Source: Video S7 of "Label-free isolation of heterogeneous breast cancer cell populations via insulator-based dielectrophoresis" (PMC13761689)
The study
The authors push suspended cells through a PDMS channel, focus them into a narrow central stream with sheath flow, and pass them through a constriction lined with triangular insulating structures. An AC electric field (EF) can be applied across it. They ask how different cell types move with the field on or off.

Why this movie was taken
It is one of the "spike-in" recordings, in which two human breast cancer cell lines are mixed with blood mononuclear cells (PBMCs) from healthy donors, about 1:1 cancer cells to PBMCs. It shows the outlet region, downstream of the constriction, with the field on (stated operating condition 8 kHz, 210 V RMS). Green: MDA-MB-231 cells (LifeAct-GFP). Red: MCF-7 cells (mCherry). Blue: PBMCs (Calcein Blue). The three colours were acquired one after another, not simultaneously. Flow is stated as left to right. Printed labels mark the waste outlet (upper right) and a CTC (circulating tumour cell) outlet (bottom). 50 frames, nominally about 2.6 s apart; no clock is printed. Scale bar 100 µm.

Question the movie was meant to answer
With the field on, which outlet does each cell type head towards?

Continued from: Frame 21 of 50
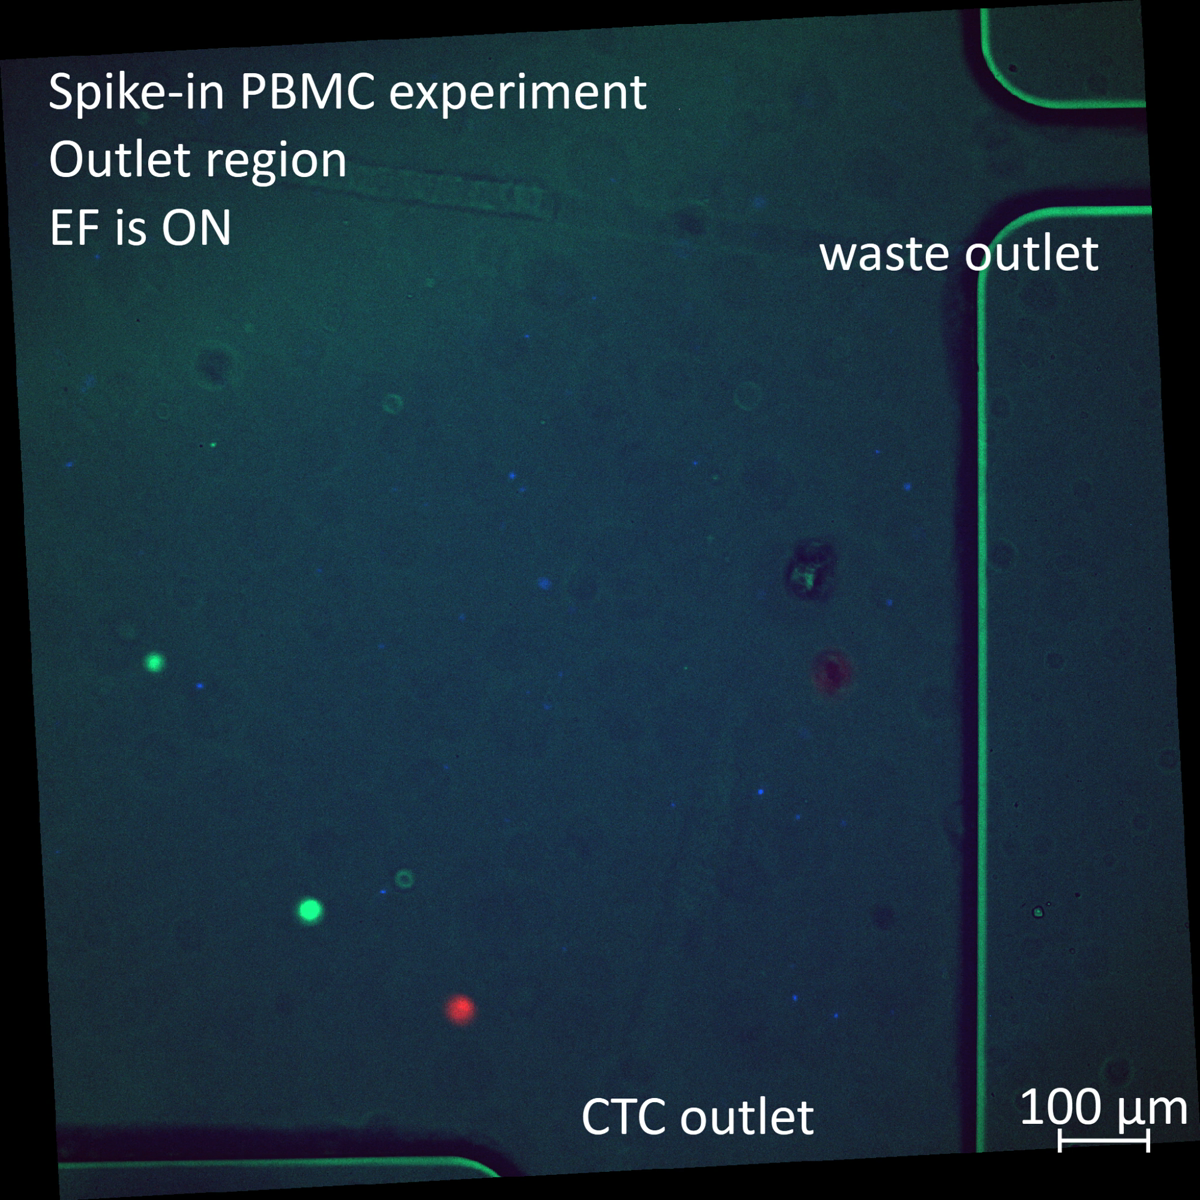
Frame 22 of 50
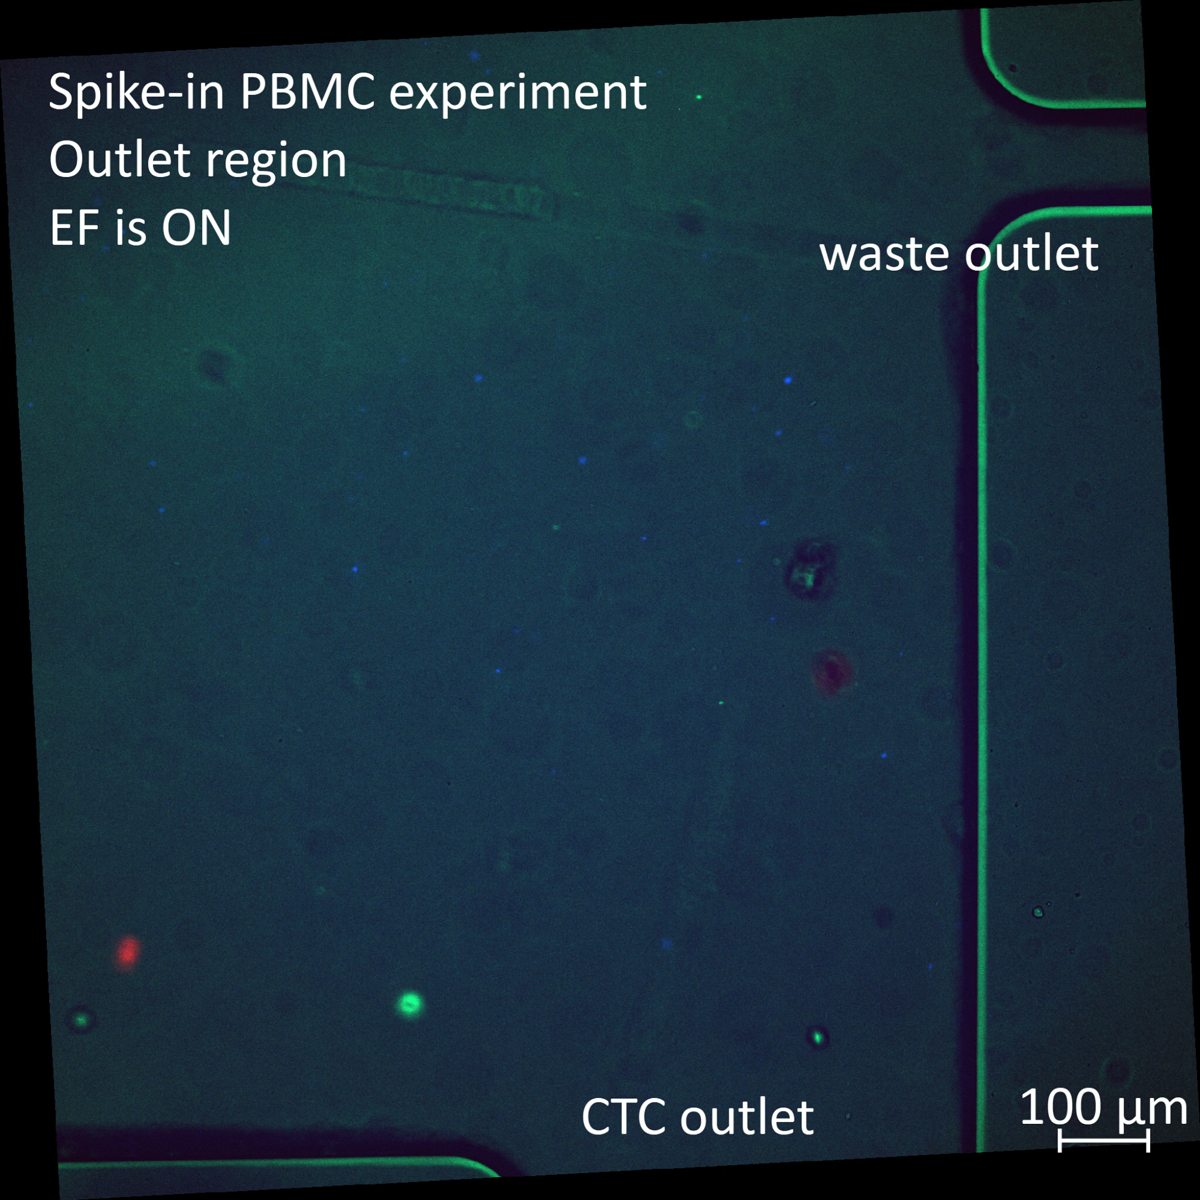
Flow has swept out the previous cells, and cancer cells and PBMCs now separate about as clearly as in frame 19. All four clear cancer-cell candidates lie deep on the CTC side. Most Calcein Blue points lie mid-chamber or toward waste; only a blurred one and a faint one lie near the CTC mouth. That fits stronger upstream displacement of cancer cells, but frame 20 showed how quickly this order can lapse, and mid-chamber PBMCs could still be drawn into the wide CTC opening.

The mCherry-positive MCF-7 signal, about 35 µm long, stretches across the expected flow, so it is more likely a tilted pair or an irregular cell than a motion streak. The brightest LifeAct-GFP cell has a dimmer centre, consistent with F-actin enriched at the MDA-MB-231 cortex, although defocus could contribute.

Correction: a small, dark-haloed GFP cell now approaches the CTC mouth, weakening frame 21's suggestion that smaller MDA-MB-231 cells stay nearer mid-chamber.

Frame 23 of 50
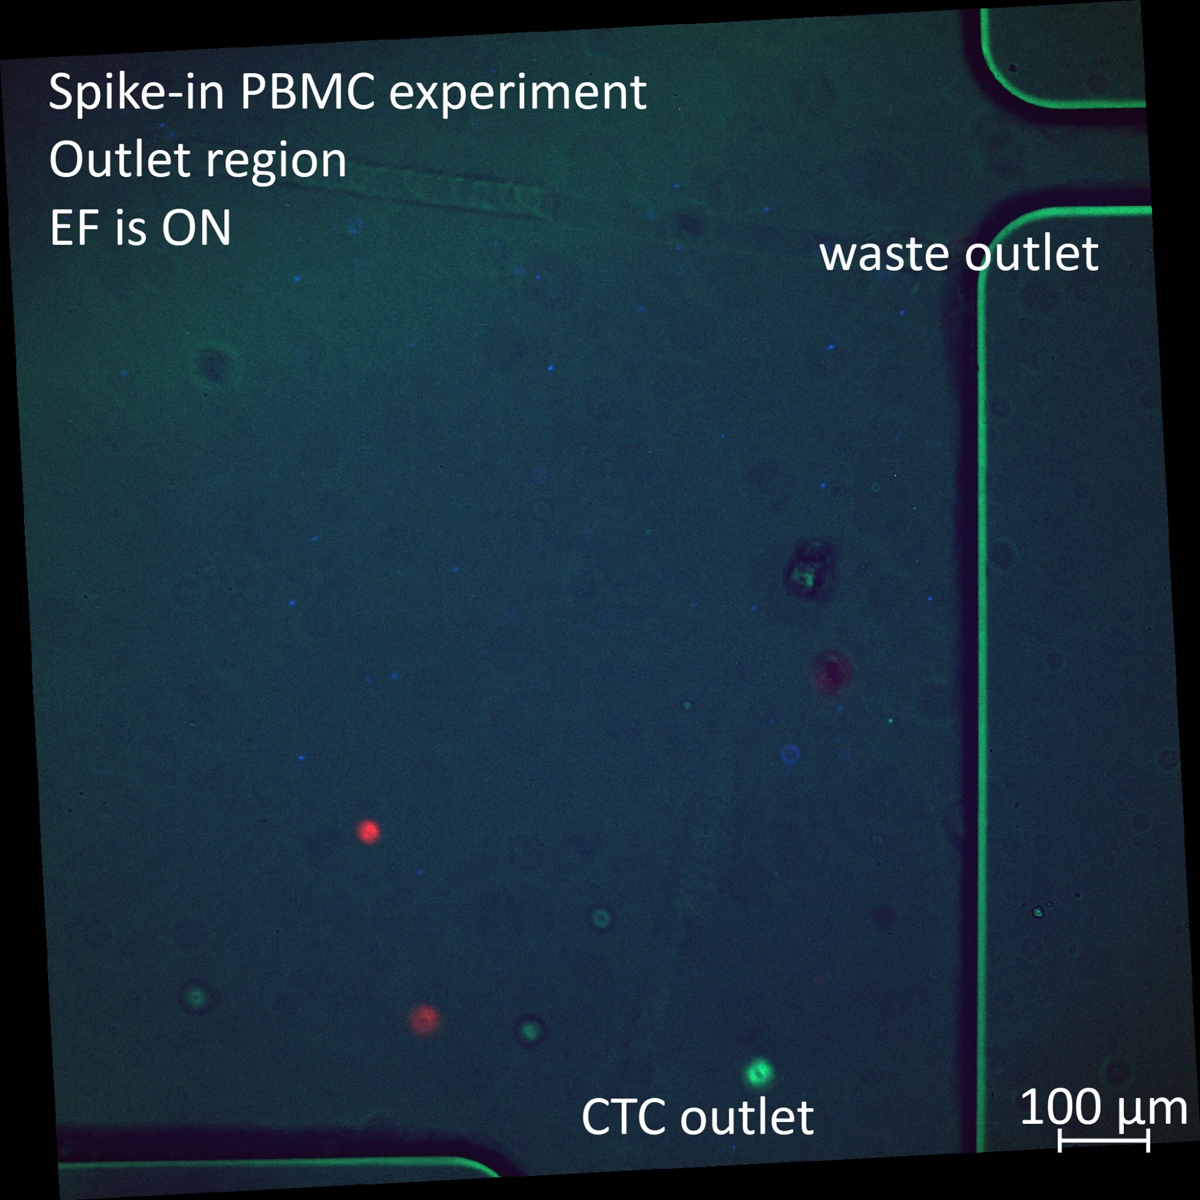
Flow has brought another mixed cancer-cell group along the CTC side, while PBMCs again keep largely to other streamlines: most Calcein Blue points lie mid-chamber or toward waste, several approaching that outlet. A bright LifeAct-GFP cell, probably MDA-MB-231, is nearing the CTC mouth. It resembles the brightest one in frame 22 and could be the same cell carried about 0.4 mm, but its neighbours give no secure match.

Both MCF-7 cells look round and single. The brighter travels nearer mid-chamber than any clear GFP cell, reversing frame 19's order and weakening any fixed difference between the lines.

Calcein Blue also forms a hollow ring about 20 µm across beside the outlet wall. Calcein fills the cytoplasm, so this is probably a defocused PBMC, supporting defocus as a source of rings.

Correction: the dim centre in frame 22's GFP cell is therefore weak evidence for cortical F-actin.

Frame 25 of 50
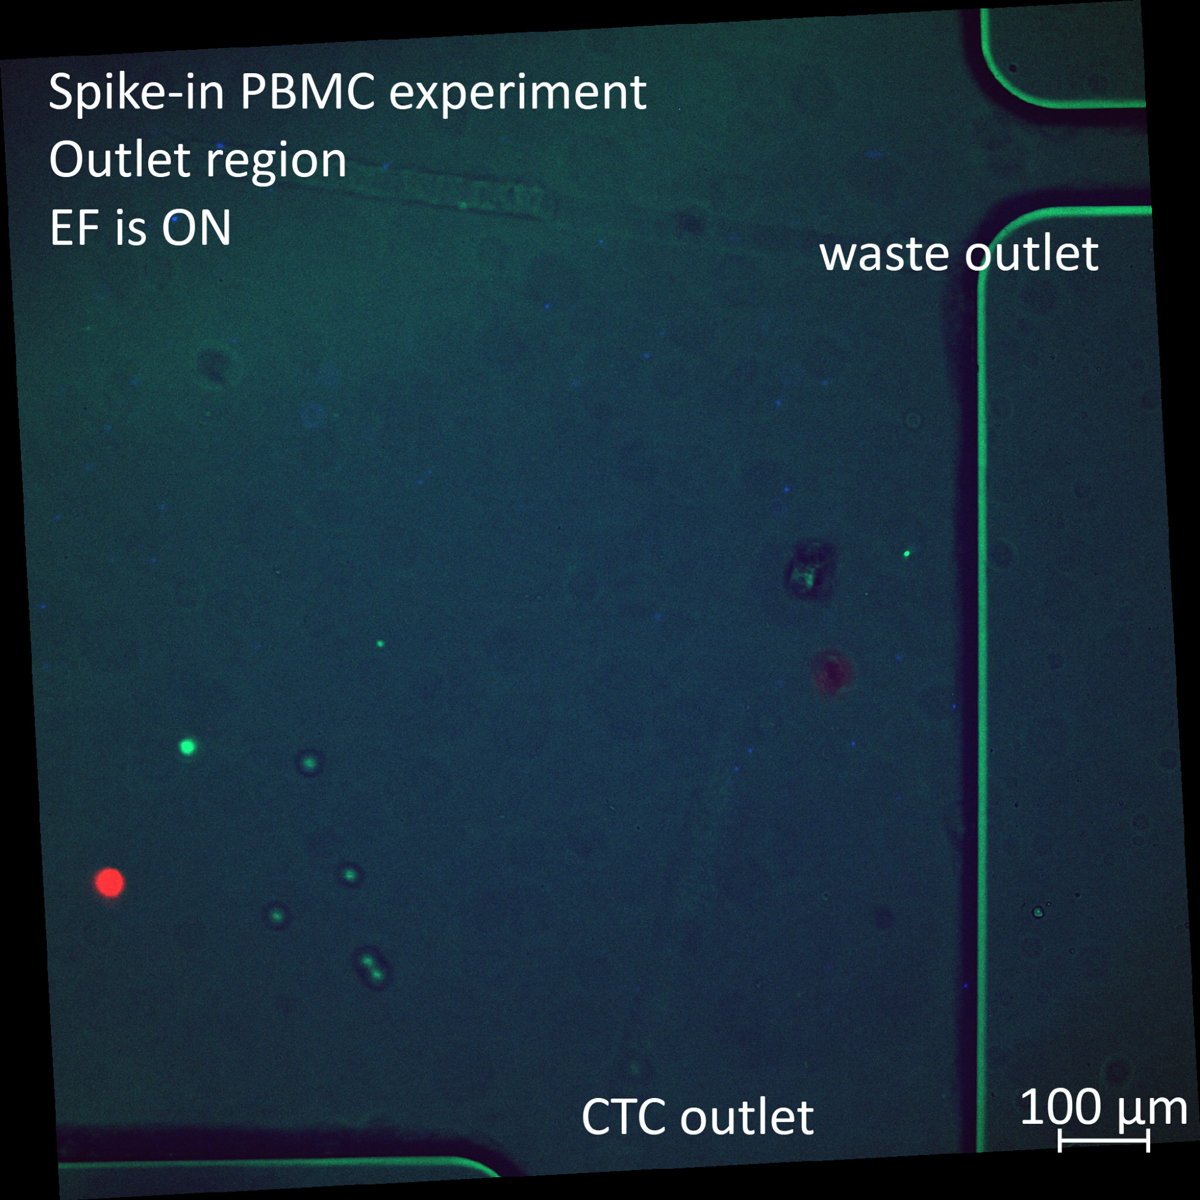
Flow cleared the previous batch, left a sparse interval, then brought another burst of cancer cells along the CTC-side band. One frame ago only one small, bright LifeAct-GFP cell near mid-chamber and a few dimmer cells were present. Now a round, saturated MCF-7 cell about 30 µm wide enters deeper on the CTC side than a filled MDA-MB-231 cell about 17 µm wide. That order fits stronger displacement of larger cells, but smaller dark-haloed cells lie just as deep, so size alone cannot explain position. The haloed singles and doublet could be weakly expressing MDA-MB-231 cells, or MCF-7 cells still out of view during the mCherry exposure.

No clear Calcein Blue points lie among this batch. Most are toward waste, one stretched along that outlet's direction, although a few beside the outlet wall reach the CTC half.

Correction: frame 23's comparison between lines was weak because its cells lay at different distances along bending streamlines.

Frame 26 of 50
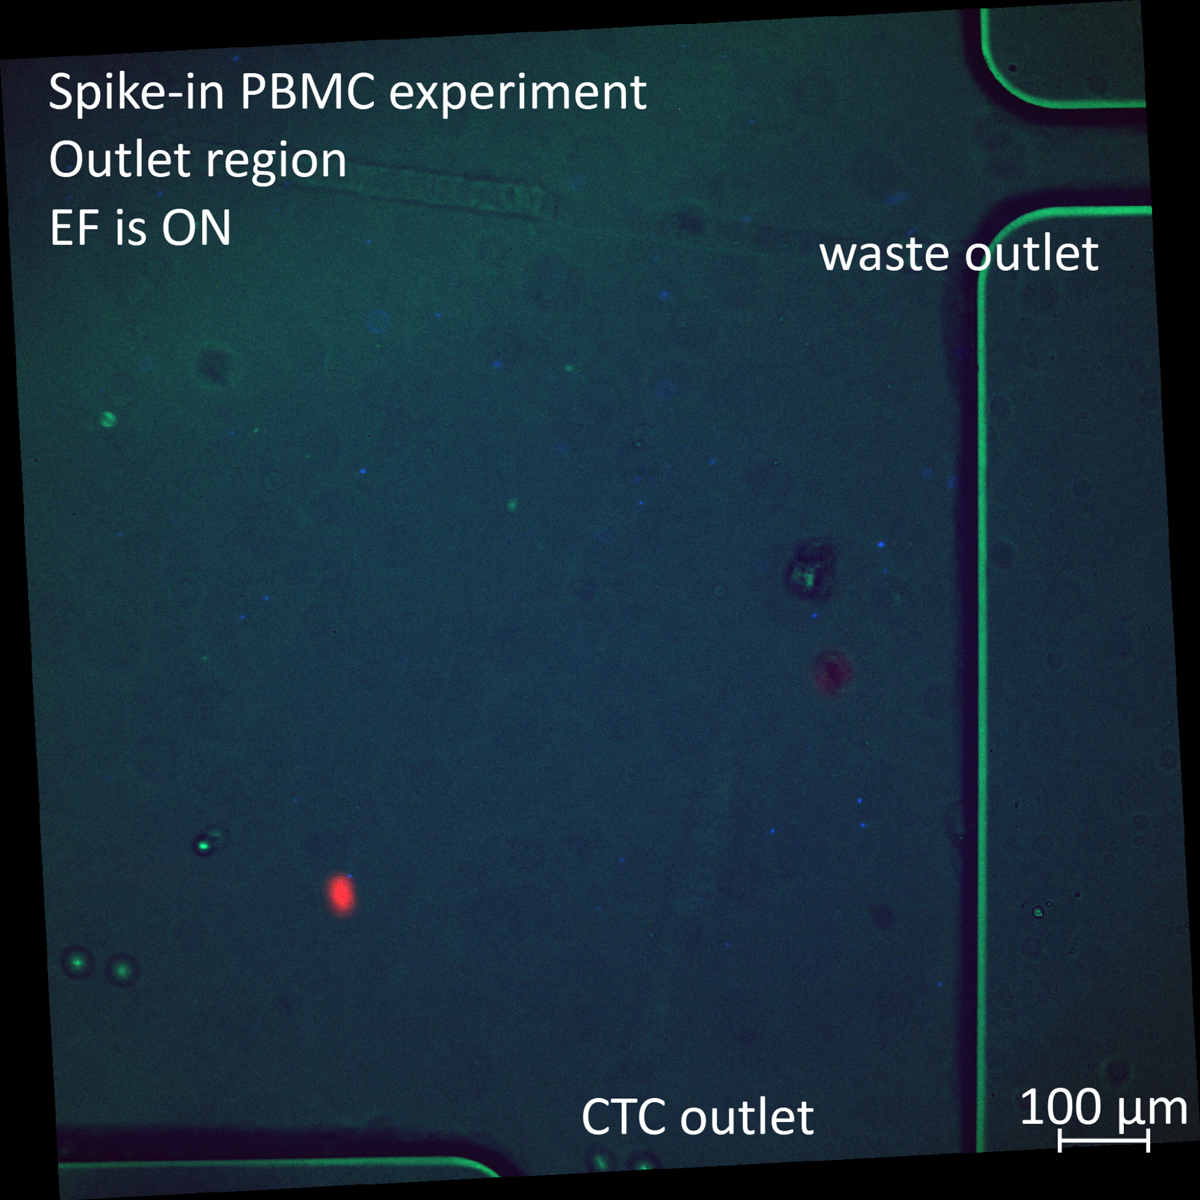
Flow has replaced the burst and is now carrying two dark-haloed GFP cells through the throat of the CTC outlet, the GFP counterpart of the MCF-7 cell caught there around frame 12. They could be cells from the previous burst, though none matches securely. Behind them, the CTC-side band holds more haloed cells and a saturated mCherry-positive MCF-7 signal about 45 µm long, elongated across the expected flow and so probably an adhering pair. A nearby doublet has one bright and one hollow lobe: perhaps unequal LifeAct expression, a mixed pair, or refraction.

Separation remains leaky. A split GFP cell about 18 µm wide enters well waste-side of mid-chamber, on the very streamline that undeflected cancer cells follow into waste in the companion field-off recording. It is probably an MDA-MB-231 cell that was barely displaced and, like the similar cell in frame 12, is likely to leave by waste. Calcein Blue points lie mostly mid-chamber or toward waste, but several beside the outlet wall reach the CTC half.

Correction: frame 25's size comparison used cells at unequal distances downstream; two small haloed cells now entering deeper than that MCF-7 cell give fairer evidence that size alone does not set position.

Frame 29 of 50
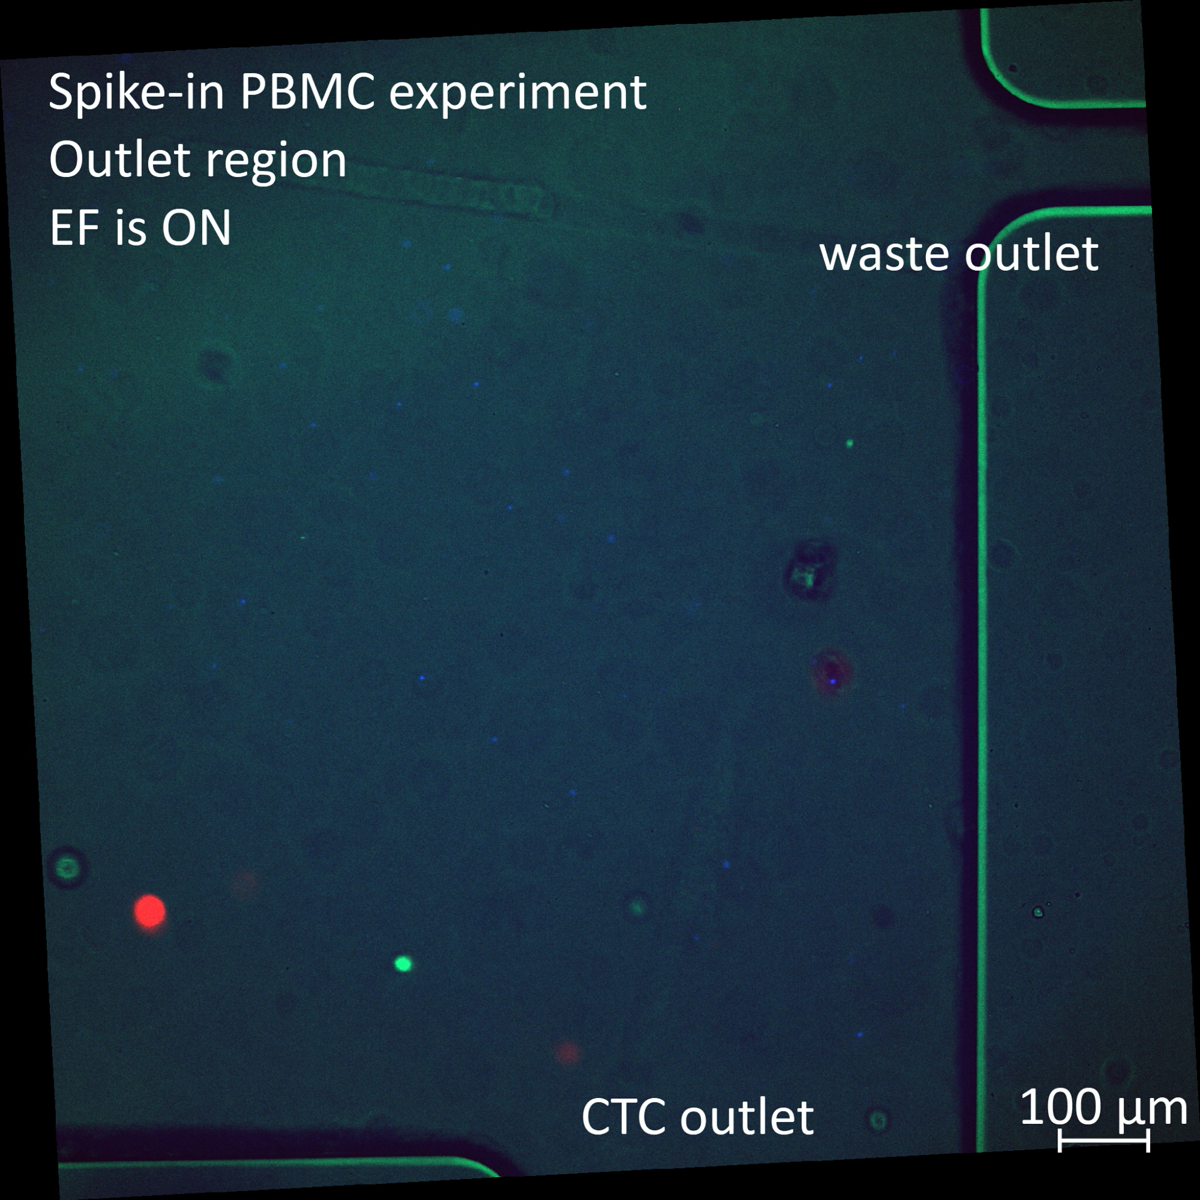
Flow has carried another MCF-7 cell or pair into the CTC outlet, and a fresh mixed batch follows it on the same side. After some haloed cells and a small MCF-7 cell passed through, the chamber nearly emptied while an intensely mCherry-positive cell sat in the outlet's throat; it has since gone, probably flushed out. A dim MCF-7 cell that entered then may be the one now nearing the mouth, roughly 0.45 mm on. Behind it, a saturated, round MCF-7 cell about 35 µm wide shares the band with a compact LifeAct-GFP cell about 19 µm wide, probably MDA-MB-231, again suggesting that size alone does not set position.

Calcein Blue points stay mostly waste-side of these cancer cells, but several form a diagonal trail from mid-chamber toward the far edge of the CTC opening. They probably mark PBMC streamlines bending into that outlet, strengthening the earlier concern that being separated from cancer cells here need not mean leaving by waste.

